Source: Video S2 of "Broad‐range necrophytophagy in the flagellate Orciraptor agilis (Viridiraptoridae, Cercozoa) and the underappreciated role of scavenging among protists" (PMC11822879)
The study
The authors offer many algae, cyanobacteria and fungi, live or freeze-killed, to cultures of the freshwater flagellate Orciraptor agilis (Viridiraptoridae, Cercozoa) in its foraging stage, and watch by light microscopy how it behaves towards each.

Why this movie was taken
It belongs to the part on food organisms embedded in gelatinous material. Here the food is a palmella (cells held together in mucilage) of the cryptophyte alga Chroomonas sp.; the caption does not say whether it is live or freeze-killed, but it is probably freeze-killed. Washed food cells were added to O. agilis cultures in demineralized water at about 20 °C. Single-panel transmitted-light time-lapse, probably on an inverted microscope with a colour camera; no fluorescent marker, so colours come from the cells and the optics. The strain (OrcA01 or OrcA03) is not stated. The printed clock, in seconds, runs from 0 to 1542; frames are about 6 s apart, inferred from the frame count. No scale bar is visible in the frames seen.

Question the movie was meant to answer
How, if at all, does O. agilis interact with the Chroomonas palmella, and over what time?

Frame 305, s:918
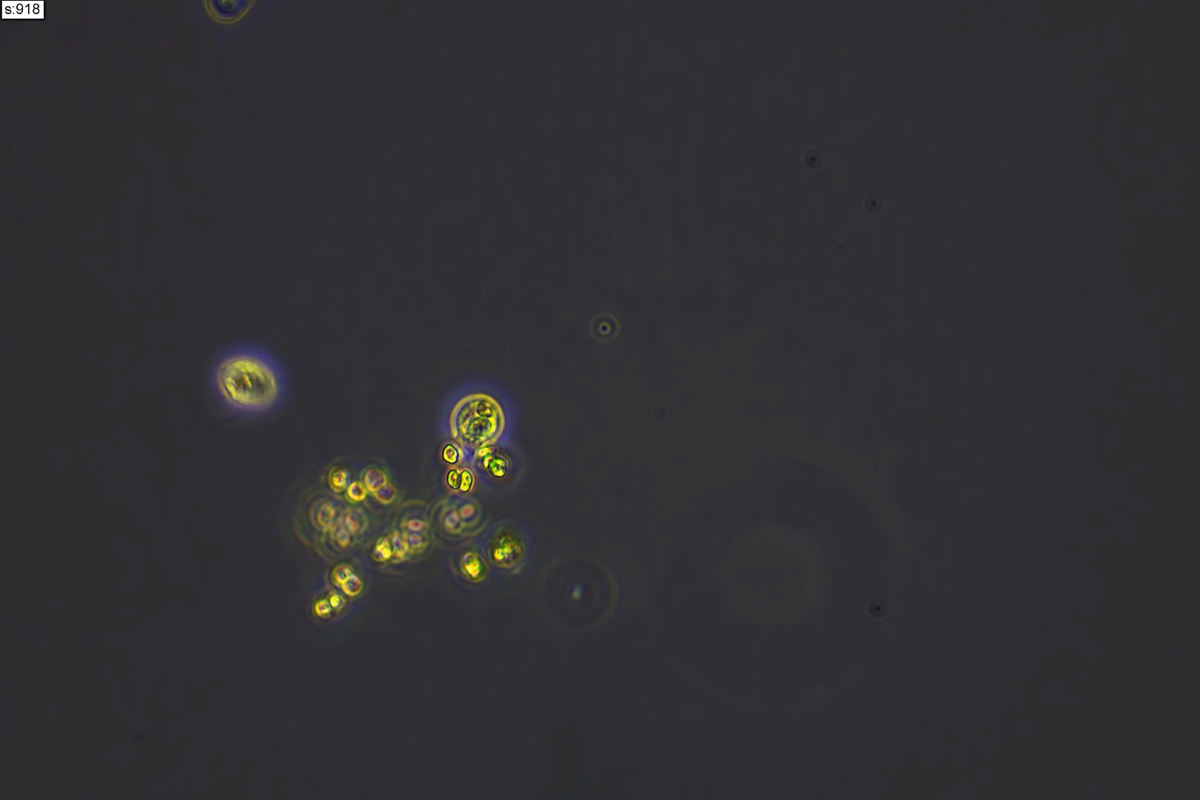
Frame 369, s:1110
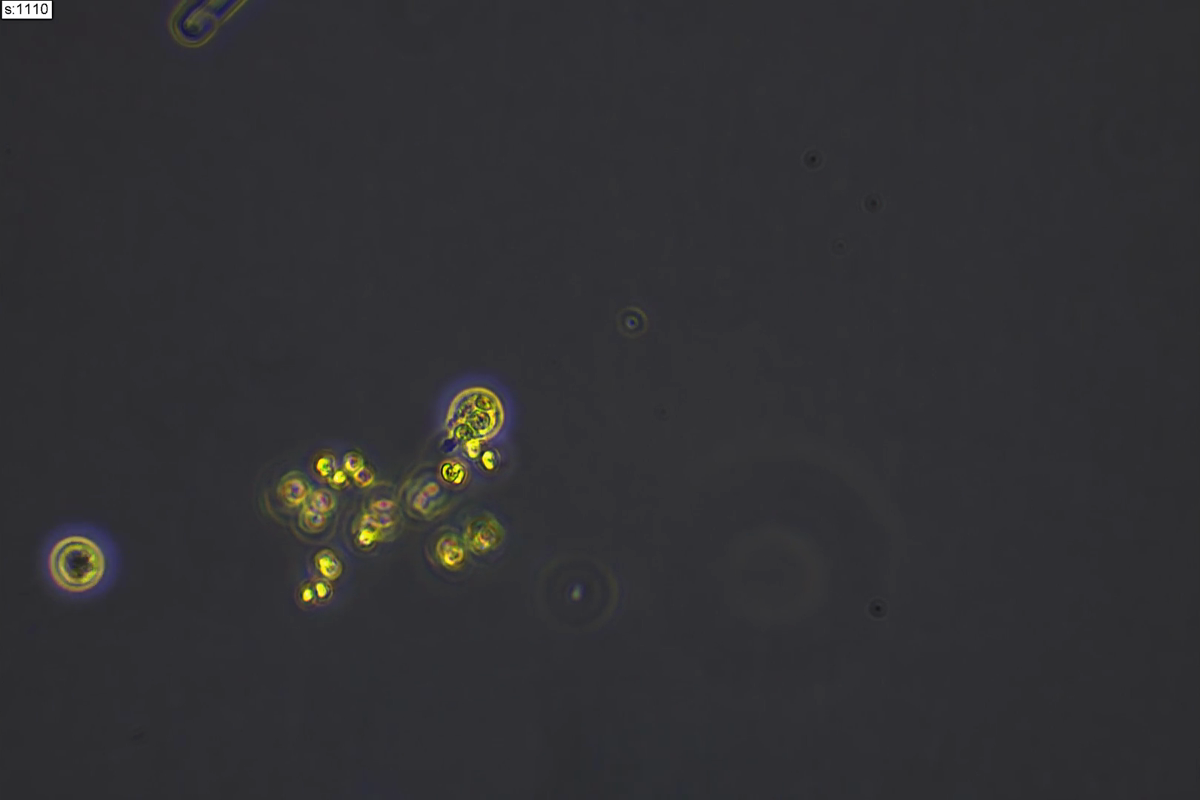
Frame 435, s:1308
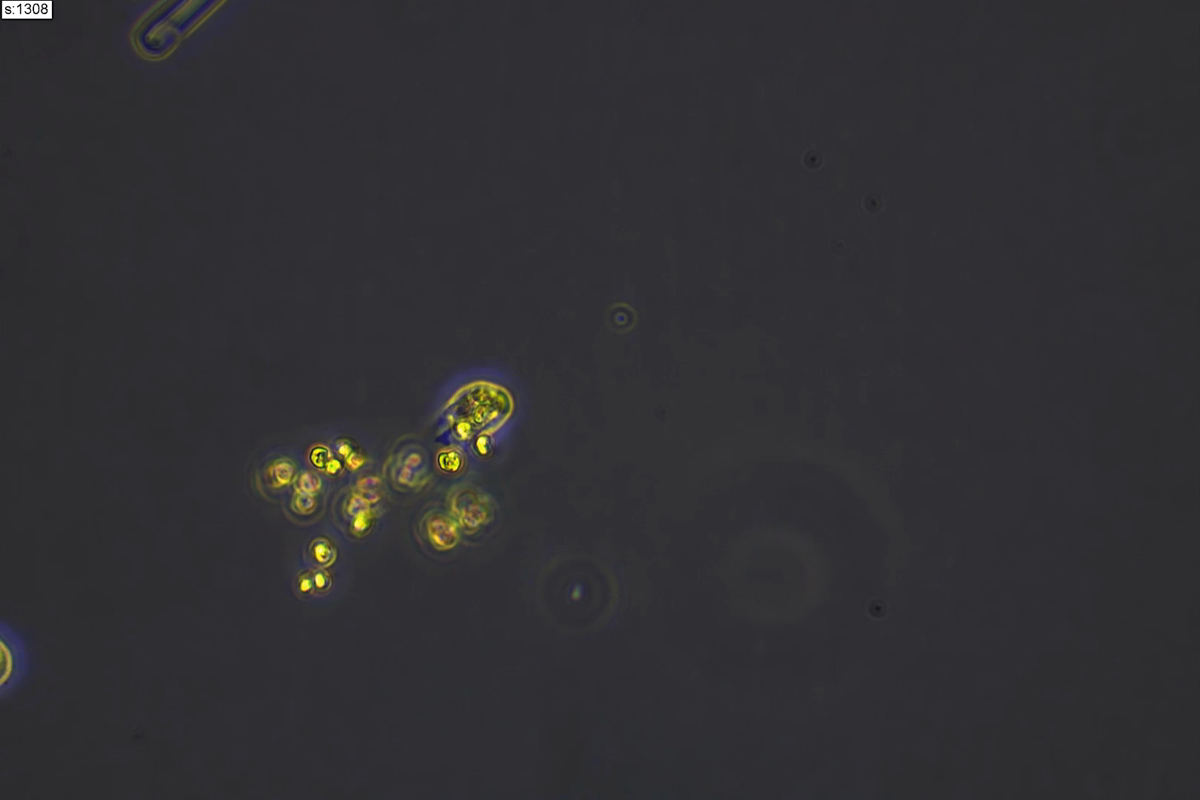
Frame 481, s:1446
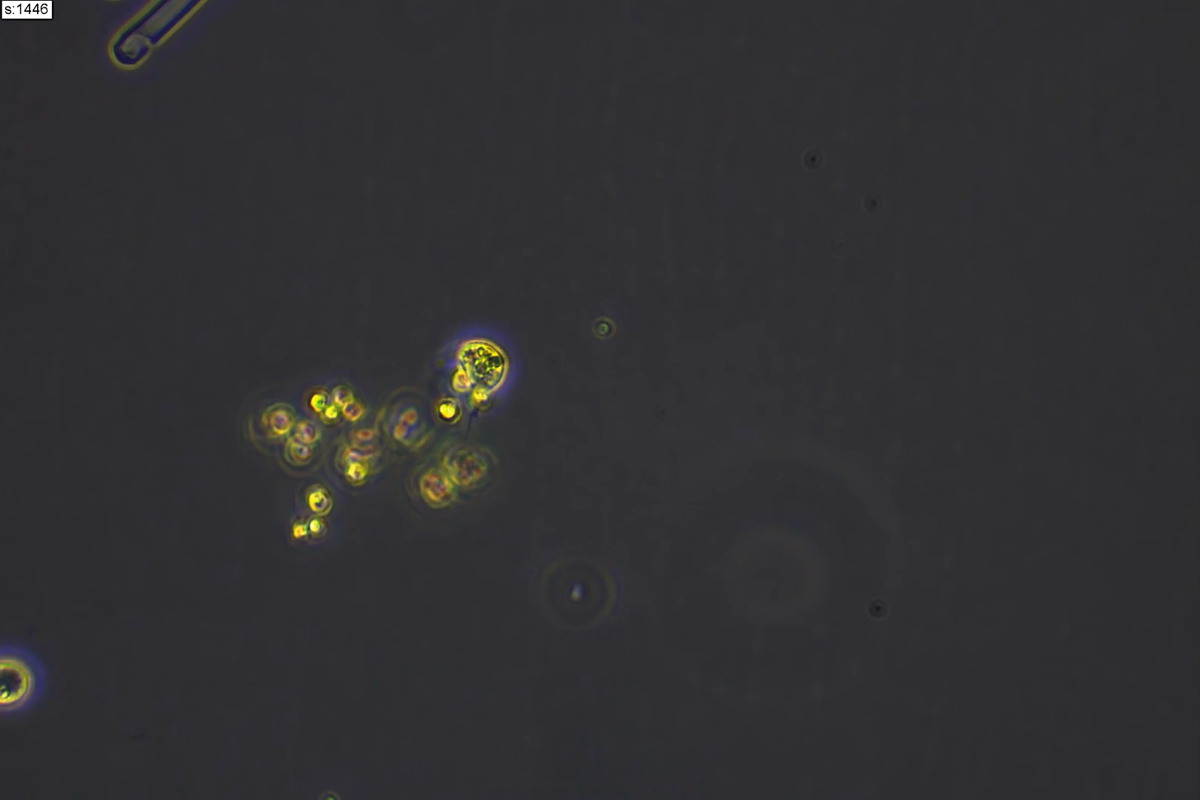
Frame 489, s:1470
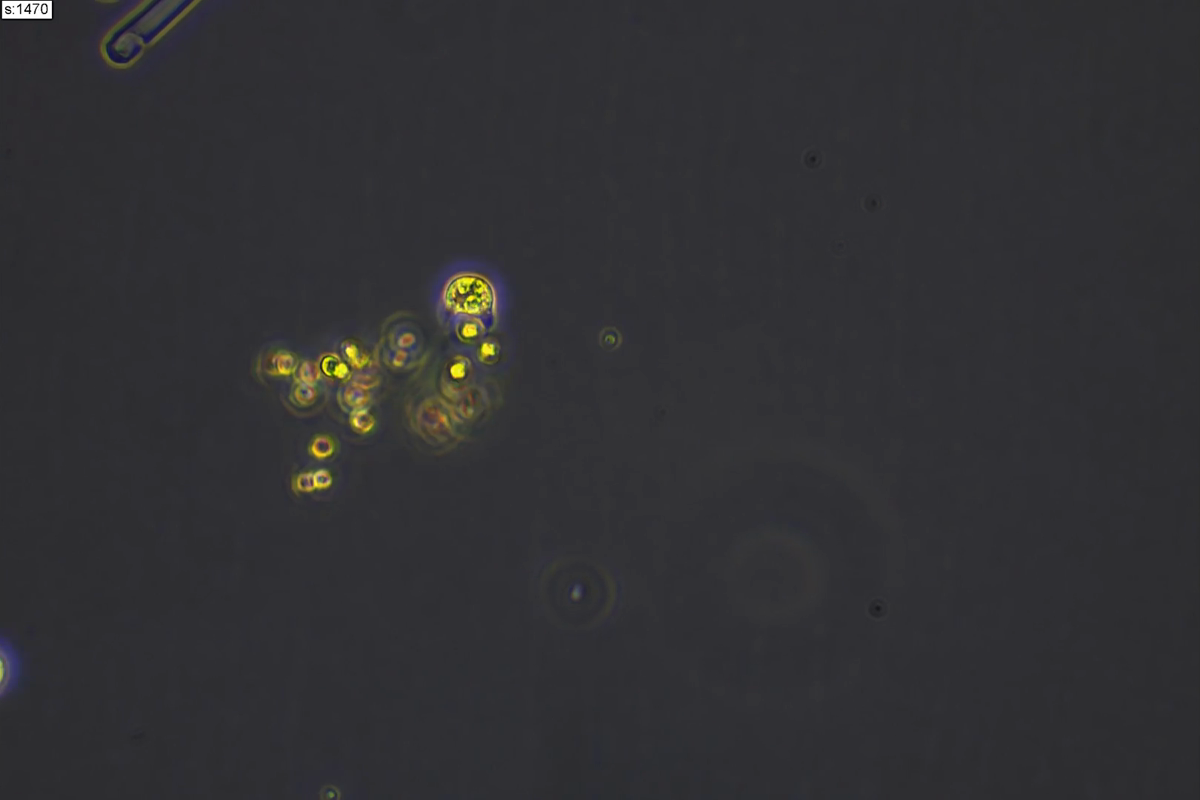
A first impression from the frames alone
A gel-embedded alga is pulled out and taken in whole, with no visible perforation step. Seen: the rimmed alga sits outside until about frame 358, crosses the flagellate's margin and lies inside its base by frame 369 (about 33 s). Its former place stays empty, the neighbouring algae keep their layout, and the body can then be followed deeper inside. No emptied algal shell appears at the feeding site. Established: O. agilis is best known for cutting holes in walled green algae and taking out the contents, while cryptophytes have only a periplast. Inference: the flagellate switches to whole-cell engulfment when there is no wall, and can extract prey through mucilage without dispersing the colony.

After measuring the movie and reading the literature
Flagellate swallows a gel-held alga whole
A flagellate known for cutting holes in algae and emptying them pulls one apparently whole alga out of a jelly colony and into its body in about half a minute, as the authors already report.

Limits first. This is one fully seen entry (1 of 1), by one flagellate in one movie, in a single focal plane. Cup closure and intactness of the alga could not be tested, and the proposed cause, lack of a wall, was not tested at all.

Orciraptor agilis is best known for cutting holes in walled algae and drawing out the contents. Here it is offered a jelly-bound colony of the cryptophyte Chroomonas. The first reader saw one alga pulled out and taken in whole, without a perforation step.

The pixels support the uptake. A rimmed alga is outside until frame 357 and within the flagellate's base by 369, 33 s on the printed clock. Its rim radius is 8.5 px outside and 8.0-8.5 px at the base. Its place loses all algal colour, while neighbouring algae keep much of theirs and stay nearly fixed relative to each other. A rimmed body then lies in the right side of the flagellate, whose outline bulges around it. When the flagellate leaves, the nearby algae are still in the colony and this one is missing.

Some measurements do not help. My track failed after frame 371, so the later path is by eye. Rim contrast falls on entry, and deeper inside the rim fit is about as weak as at random places in the flagellate, so its size there is unknown. The signal of the neighbouring pair also declines.

Two details of the claim need correction. The vacated place holds a dark lobed projection, presumably a pseudopodium. And the alga had been against or partly inside the margin from about frame 211 to 285, then stood apart, and was taken about 220 s later. Softening of the gel in that time cannot be excluded.

The best explanation is whole-cell phagocytosis by pseudopodia, about 90% likely. Video S1 is the contrast: the flagellate slowly fills from a Eudorina cell that stays in place.

The source paper says this already. It reports whole-cell removal without a distinct perforation phase in Volvox and Pandorina, and similar feeding on Chroomonas with this movie cited; Fig. 4E shows it. Because Volvox and Pandorina cells have walls (established knowledge), the no-wall switch is weaker than stated, although the authors relate feeding time to walls. The wall-cutting work on desmids is the nearest other paper opened.

What is left is one hold, loss and retake of the same alga, which colony rotation could partly explain. The finding is real and already published.

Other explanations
1. The alga only moved above or below the flagellate, about 5%. For: overlaps at frames 359-363 and 371-379; one focal plane. Against: crescent around it, bulging outline, absence after departure.
2. Only the contents entered, about 5%. For: a periplast cannot be resolved, and the rim fit deep inside is no better than the null. Against: rim radius unchanged at the base (4 of 4 frames) and no remnant seen.
3. Softening of the gel or a hidden perforation during the earlier contact, about 15%; compatible with whole-cell uptake. For: the alga lay against the margin for about 220 s, from 211 to 285. Against: it kept its rim and shape, and the perforation times reported are about 30 min for Eudorina (process including mucilage lysis) and 45 min for Mougeotia. No lysis assay exists here.
4. Colony drift or rotation carried the alga in, about 1% for frames 358-369. Against: neighbours nearly fixed while it moves over 20 px.

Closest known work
PMC11822879 (source, opened): same species, food, movie and conclusion. PMC9721047 (opened at passages): same species on walled desmids, with lysopodium and enzymatic wall cutting; the contrast case. PMC11893160 (not opened, abstract opening only): an amoeba that dissolves entire algal cells; different mechanism. Searches on cryptophyte engulfment, removal from gelatinous colonies and prey release gave nothing closer. What is left as new is only the timing of one event and a single hold, loss and retake of the same alga.

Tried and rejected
Automatic track after frame 371: dropped, it jumped to the middle alga (a check against). Rim-size test deep inside the flagellate (383-391): inconclusive, contrast close to the null. Frozen frames as a cause: rejected. Passive drift: rejected for the uptake. Loss by defocus: unlikely, since the right neighbour keeps its signal; the pair's signal declines. In my first report I wrote that 'over a minute' separated the two contacts; it is about 220 s from frame 285 to 358.

